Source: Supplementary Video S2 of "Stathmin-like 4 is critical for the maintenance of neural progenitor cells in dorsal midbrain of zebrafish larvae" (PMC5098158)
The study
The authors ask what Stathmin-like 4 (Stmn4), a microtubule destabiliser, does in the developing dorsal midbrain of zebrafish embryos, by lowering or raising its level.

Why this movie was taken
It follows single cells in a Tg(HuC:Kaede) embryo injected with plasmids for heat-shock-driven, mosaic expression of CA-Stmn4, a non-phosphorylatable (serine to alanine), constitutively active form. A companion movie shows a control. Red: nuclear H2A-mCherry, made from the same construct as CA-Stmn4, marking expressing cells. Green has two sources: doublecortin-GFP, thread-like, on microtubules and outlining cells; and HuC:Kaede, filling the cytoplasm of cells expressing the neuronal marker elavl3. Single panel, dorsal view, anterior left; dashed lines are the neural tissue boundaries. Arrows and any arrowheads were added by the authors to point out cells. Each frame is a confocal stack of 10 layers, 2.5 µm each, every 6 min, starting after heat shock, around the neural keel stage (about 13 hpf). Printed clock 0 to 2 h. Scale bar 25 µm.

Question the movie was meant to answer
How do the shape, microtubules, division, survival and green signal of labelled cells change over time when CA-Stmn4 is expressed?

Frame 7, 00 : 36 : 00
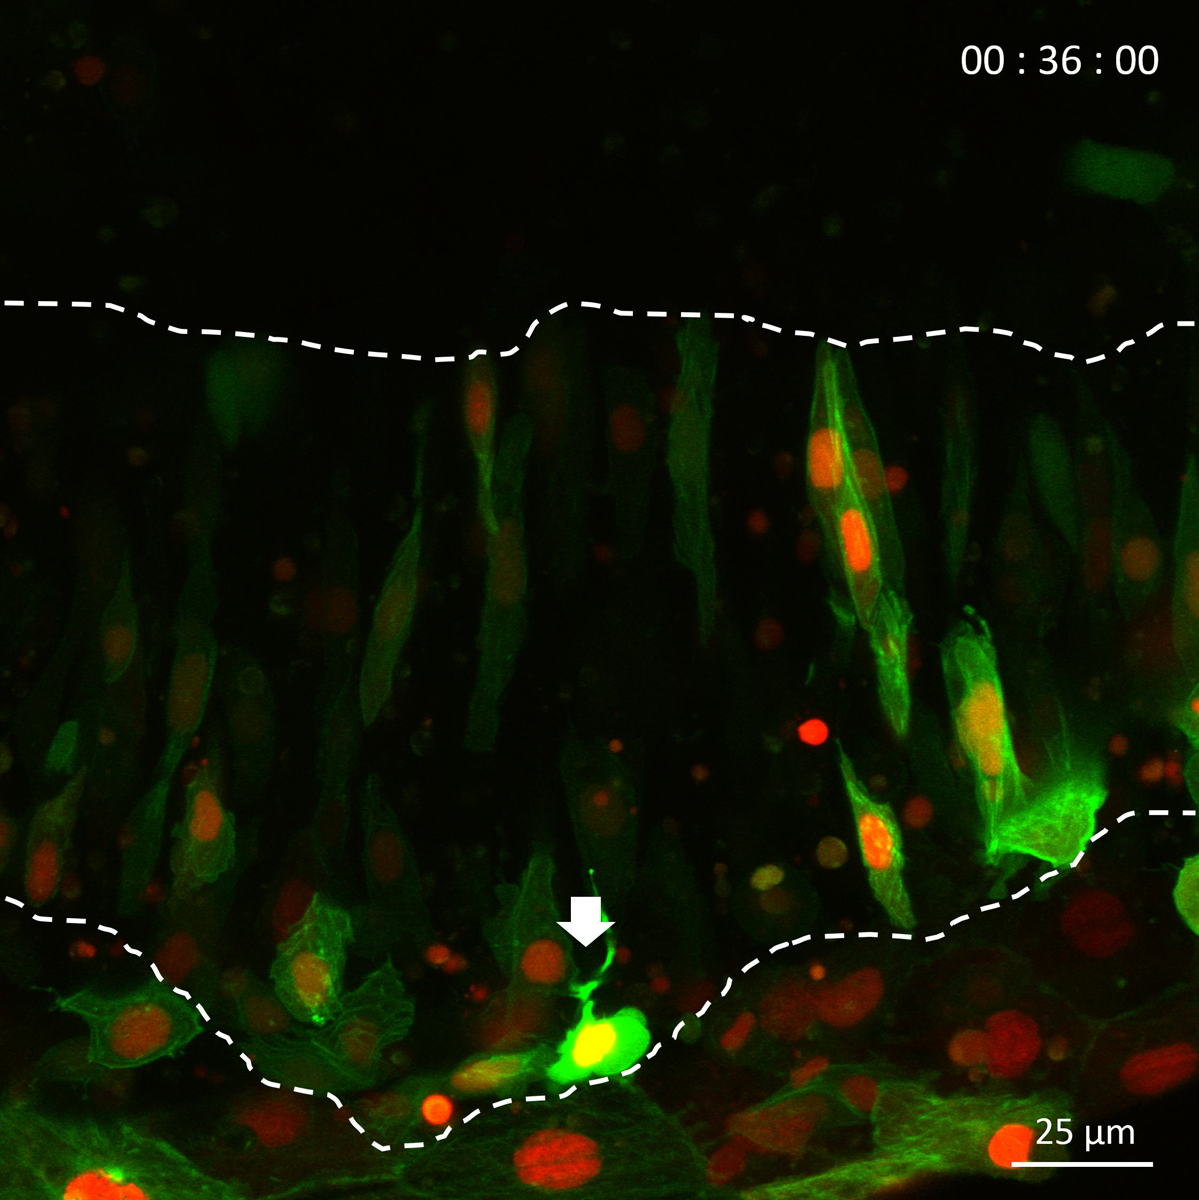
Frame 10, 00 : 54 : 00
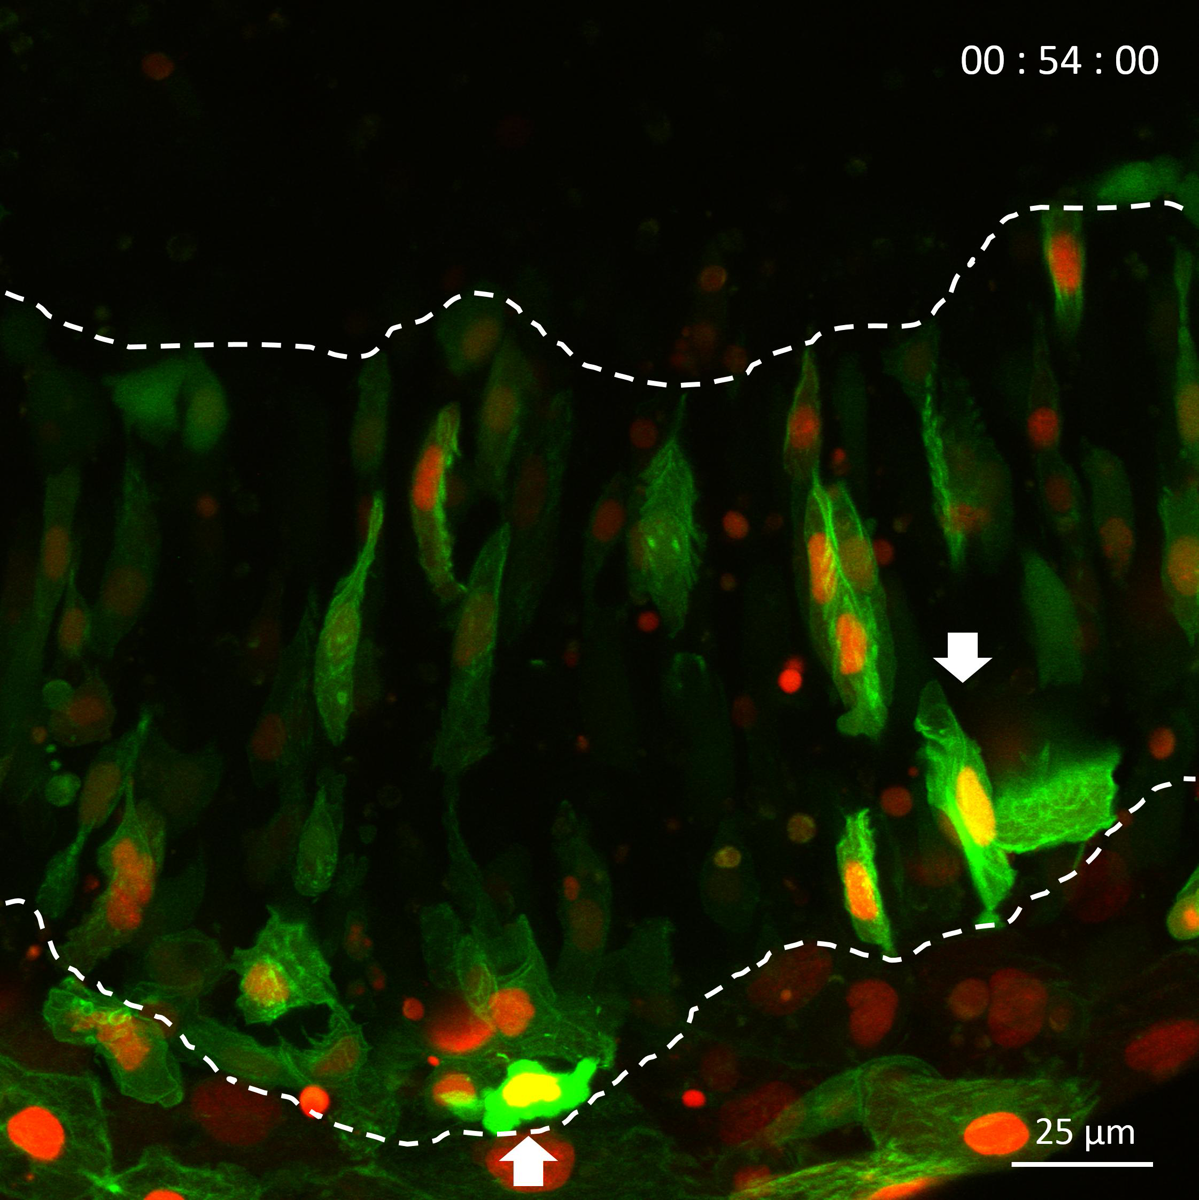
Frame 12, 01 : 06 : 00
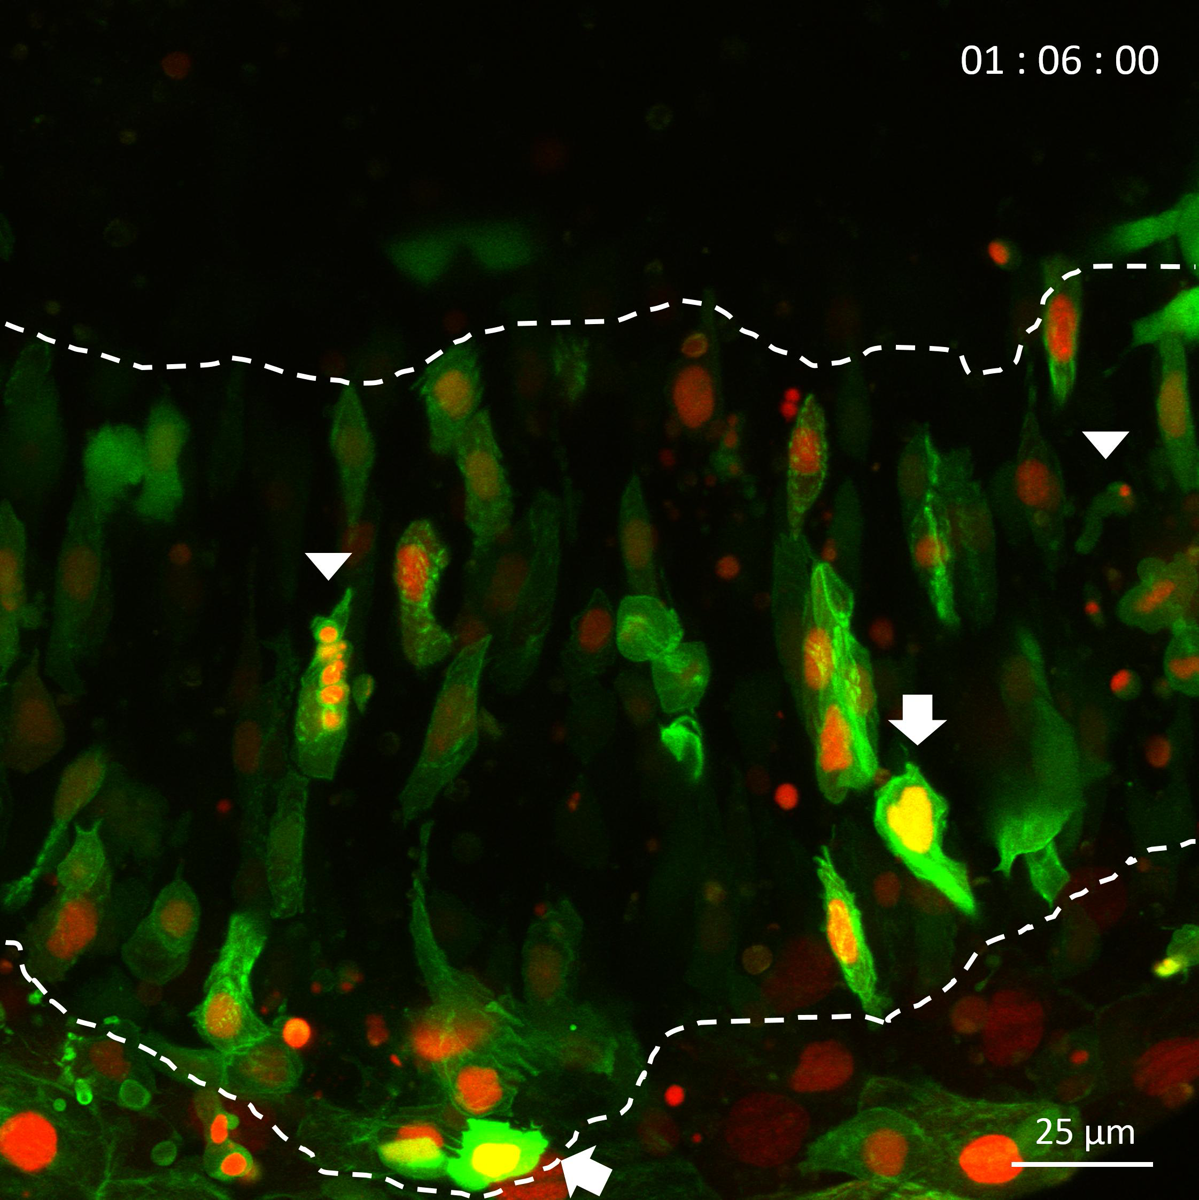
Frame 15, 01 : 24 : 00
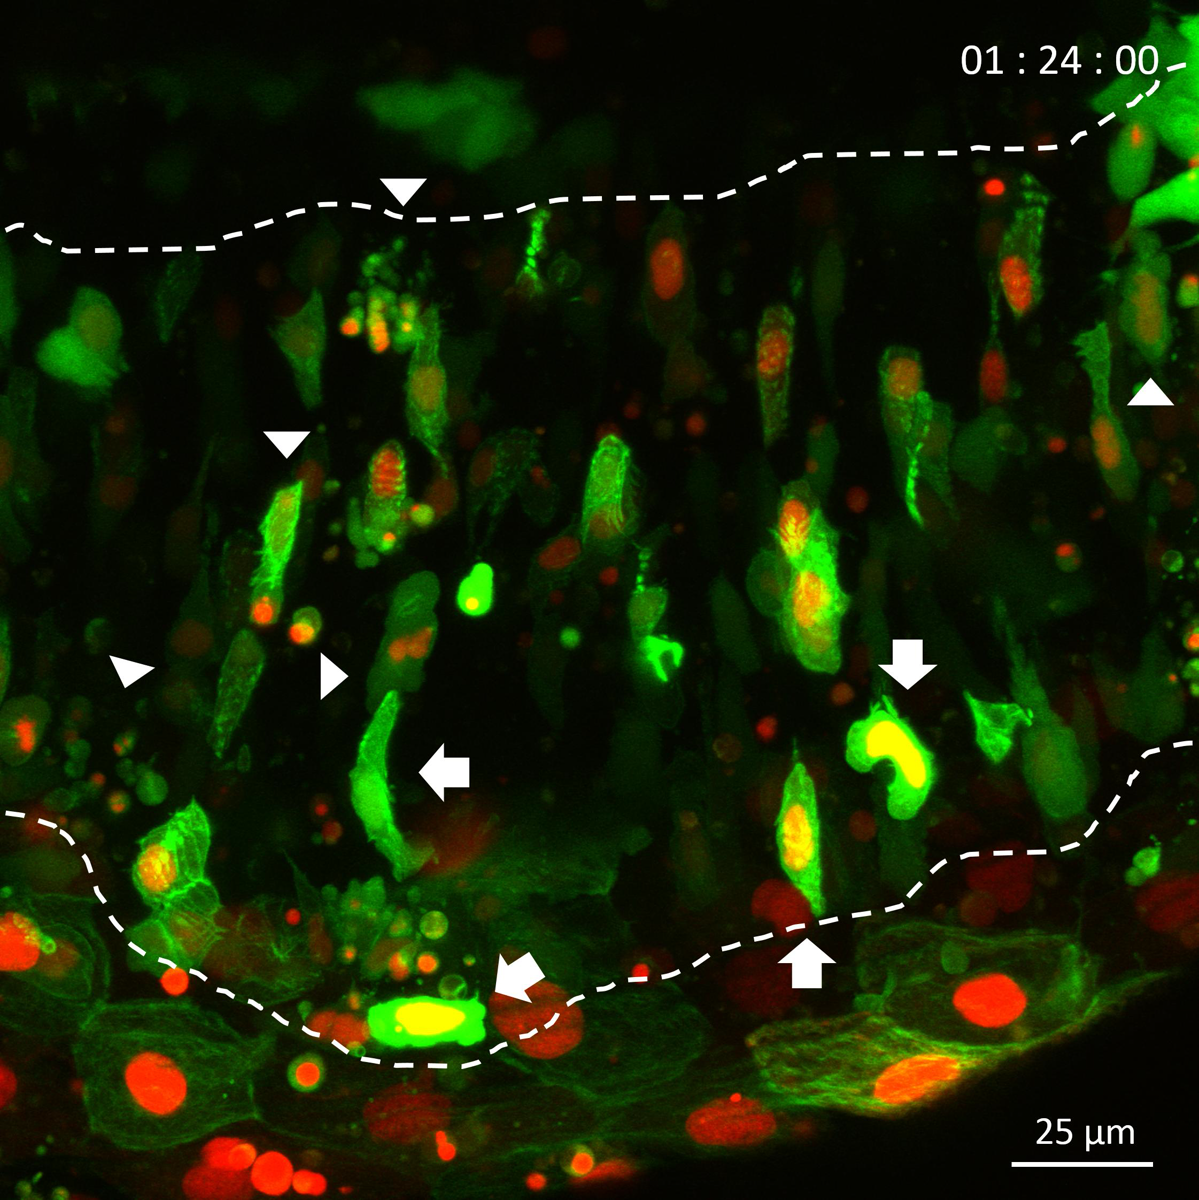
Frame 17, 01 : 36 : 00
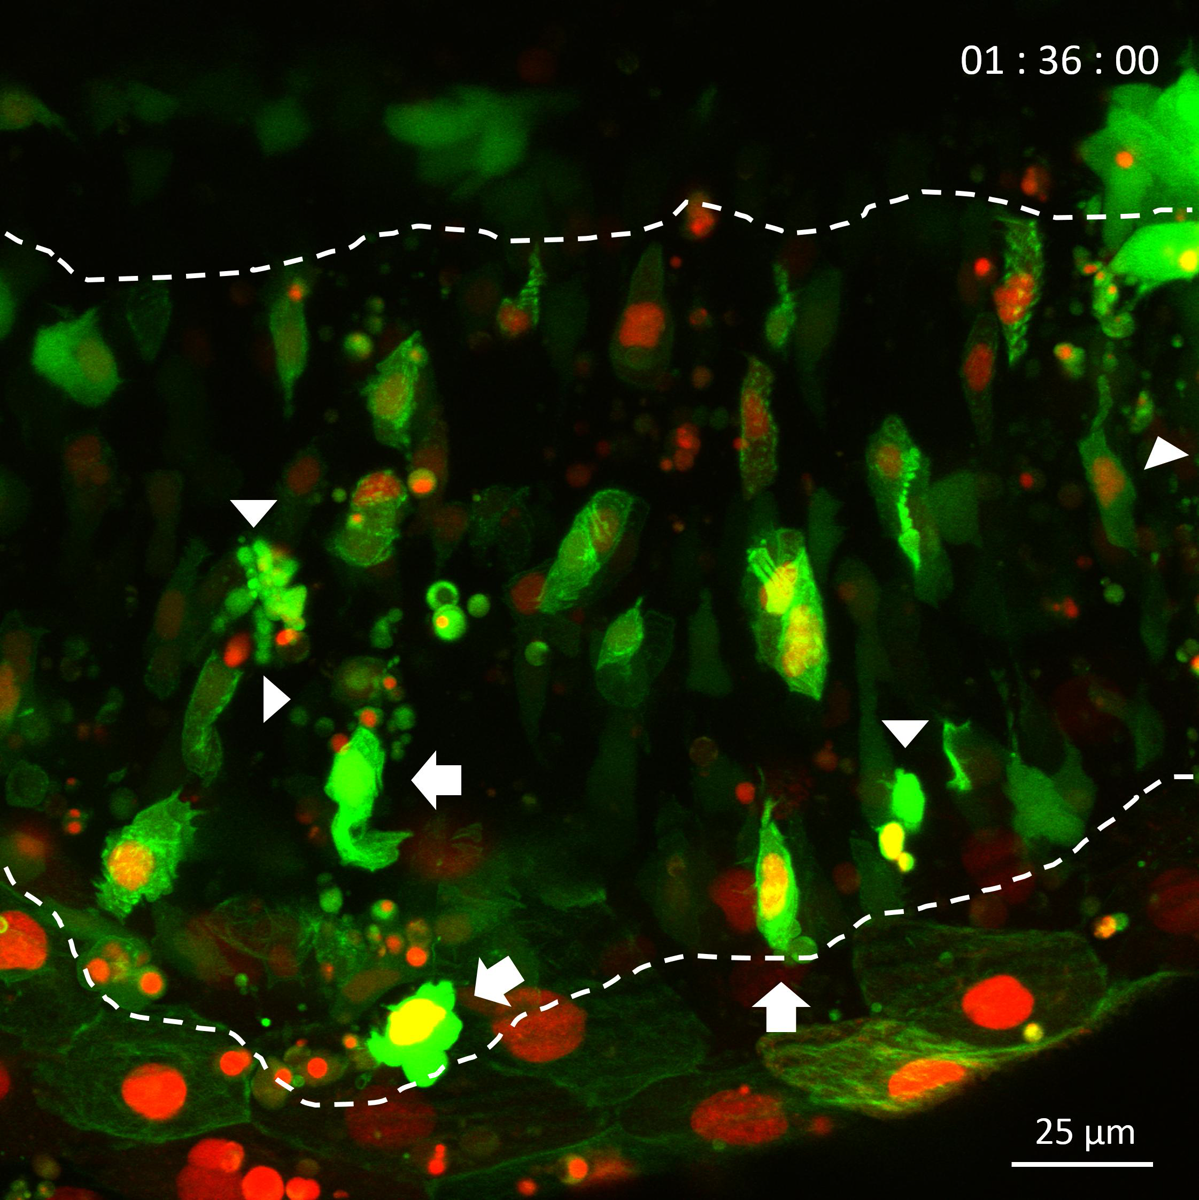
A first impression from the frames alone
A hoop-shaped doublecortin-GFP body with no visible H2A-mCherry nucleus brightens strongly, then disappears. Seen: a faint arch at 54 min becomes a clear U-shaped hoop at 60 min, a claw at 66, a fringed bright body at 72 and a saturated compact body at 78. It is hooked and ragged at 84-90 min and I cannot follow it clearly afterwards. No nuclear mCherry is evident inside it at any of these times. Inference: if this is a piece of cell without a nucleus, such as a severed process end or end-foot, its brightening cannot come from newly transcribed HuC:Kaede. It would have to come from compaction, freed or re-bundled doublecortin-GFP, or movement into the imaged layers. The hoop could be a marginal microtubule band curling in a collapsing fragment. This bears directly on the unresolved source of the green signal. An H2A-negative but nucleated cell remains possible because labelling is mosaic.

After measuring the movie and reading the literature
Bright green hoop: perhaps a half-imaged cell
One green hoop with no visible red nucleus fills out into a bright blob and then vanishes in the zebrafish brain movie; it may be part of a cell moving in and out of the thin slab being imaged, but this was not tested directly, and a loose nucleus-free piece of cell cannot be excluded.

What cannot be settled comes first. The movie is a projection of ten layers, so whether this body has a nucleus, and whether it moves in depth, is untested. Everything below concerns one body.

Seen: a faint arch at 54 min, under the tail of a cell about to divide, becomes a hoop at 60 min, a claw at 66, a filled body about 9 x 11 µm across at 72-78, a hook at 84 and a block at 90. At 96 min it is gone. Its summed green rises at least twelve-fold in 18 min at constant field brightness. No red nucleus is seen in 7 of 7 frames; the faint red matches bleed-through. The first reader's observation is right.

Inferred: green is being added to the projection, since area and total grow together. That argues against compaction and, given the pace, against fresh reporter synthesis. The neighbouring dividing pair loses no green, so the body is unlikely to be its severed process. Part of a bright cell moving into the slab and out again is my preferred reading, at about 55%. It shrank when the field was re-centred and left no bright beads. In the control, 1 of 3 bright pieces followed shows a nucleus that comes in blurred, sharpens, and is lost again. So a nucleus can be out of view for a while.

Several results speak against this. A very bright body just outside the slab should give haze, and there was almost none before the hoop appeared; the limbs were sharp at once, while another body in this movie visibly blurs. A convex cell should enter as a spot, not a hoop. The other 2 of 3 control pieces never showed a nucleus. Nuclei around the body show no whole-field focal jump when it shrinks or vanishes. A nucleus-free fragment, or a lobe spreading within the slab, therefore stays possible.

Bright green bodies without red nuclei are common in the control too, in 20 of 21 frames (skin and edge cells included), so the look does not depend on CA-Stmn4. The hoop shape itself was not seen there.

In the paper, Fig. 5k puts an arrow on this body, as an elavl3-expressing cell; the movie does not. It is absent from Fig. 5l. So 1 of the 4 arrows in Fig. 5k points to a body with no visible CA-Stmn4 reporter, whose sudden brightness may reflect arrival in the imaged volume and not newly switched-on elavl3. That is a caution about one label, with no claim about the paper's counts. The searches found no matching structure.

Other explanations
1. Anucleate fragment or end-foot, moving into and out of the slab or flowing within it: about 17%. For: no nucleus in 7 of 7 frames; sharp hooked outline; 2 of 3 control pieces also lack a nucleus. Against: about 9 x 11 µm and as bright as whole cells; absence of mosaic H2A is not absence of a nucleus.
2. A cell already lying in the slab that spreads, swells or pushes out a lobe: about 12%. For: sharp limbs, no prior haze. Against: it would have to be almost dark in frame 9 and lose everything in 6 min.
3. Death and clearance: about 7%. Against: 0 px above G 230 in frame 17; a fragmenting cell in the same movie leaves 2148, 2147, 959, 752, 445 px in frames 17-21 (fixed box that may include neighbours).
4. Severed process of the dividing cell: about 4%. For: starts at the tip of its tail and touches the lower daughter. Against: the pair's green does not fall (520k, 556k, 658k above G 45, frames 10-12); the body reaches 699k above G 90, only 6% more than the pair, though clipped.
5. Compaction or re-bundled DCX-GFP: about 3%; area would not grow 23x.
6. New Kaede made in place: about 2%; too fast (inference).
Gain change is excluded for frames 11-14.

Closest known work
Nearest paper opened: PMC5098158 (source). Same body, arrowed as an elavl3 cell in Fig. 5k. Left as new: only that this one arrowed body has no visible CA-Stmn4 reporter nucleus, passes through a hoop, and is gone 24 min later.
PMC5507856 (opened, passages): GFP-DCX exchanges fast on microtubules and faster after nocodazole or taxol, in cultured cells; no hoops, fragments or brightening in embryos.
PMC5653239 (abstract only): delaminating chick and mouse neurons shed apical membrane; wheel-like microtubules; much smaller and a different setting.
PMC5945229 (abstract only): neurons withdraw the apical endfoot.
PMC9674339 (abstract only): microglia engulf dying zebrafish neurons; a different clearing cell and setting.
No paper on a nucleus-free hoop in the zebrafish keel was found in titles and abstracts.

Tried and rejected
Display gain in frames 11-14. A red nucleus hidden in the projection. Compaction. Whole-field focal jump at 14->15 or 16->17: not found, and this counts against a simple focus account; the measure does register larger turnover elsewhere (main 1->2, 12/25 lost; control 12->13, 8/19 lost). Haze before arrival: almost none, also against. Low-threshold masks in frames 15-16 merge with the touching daughter and were not used. My first control box mixed neighbouring pieces and was replaced by single components.

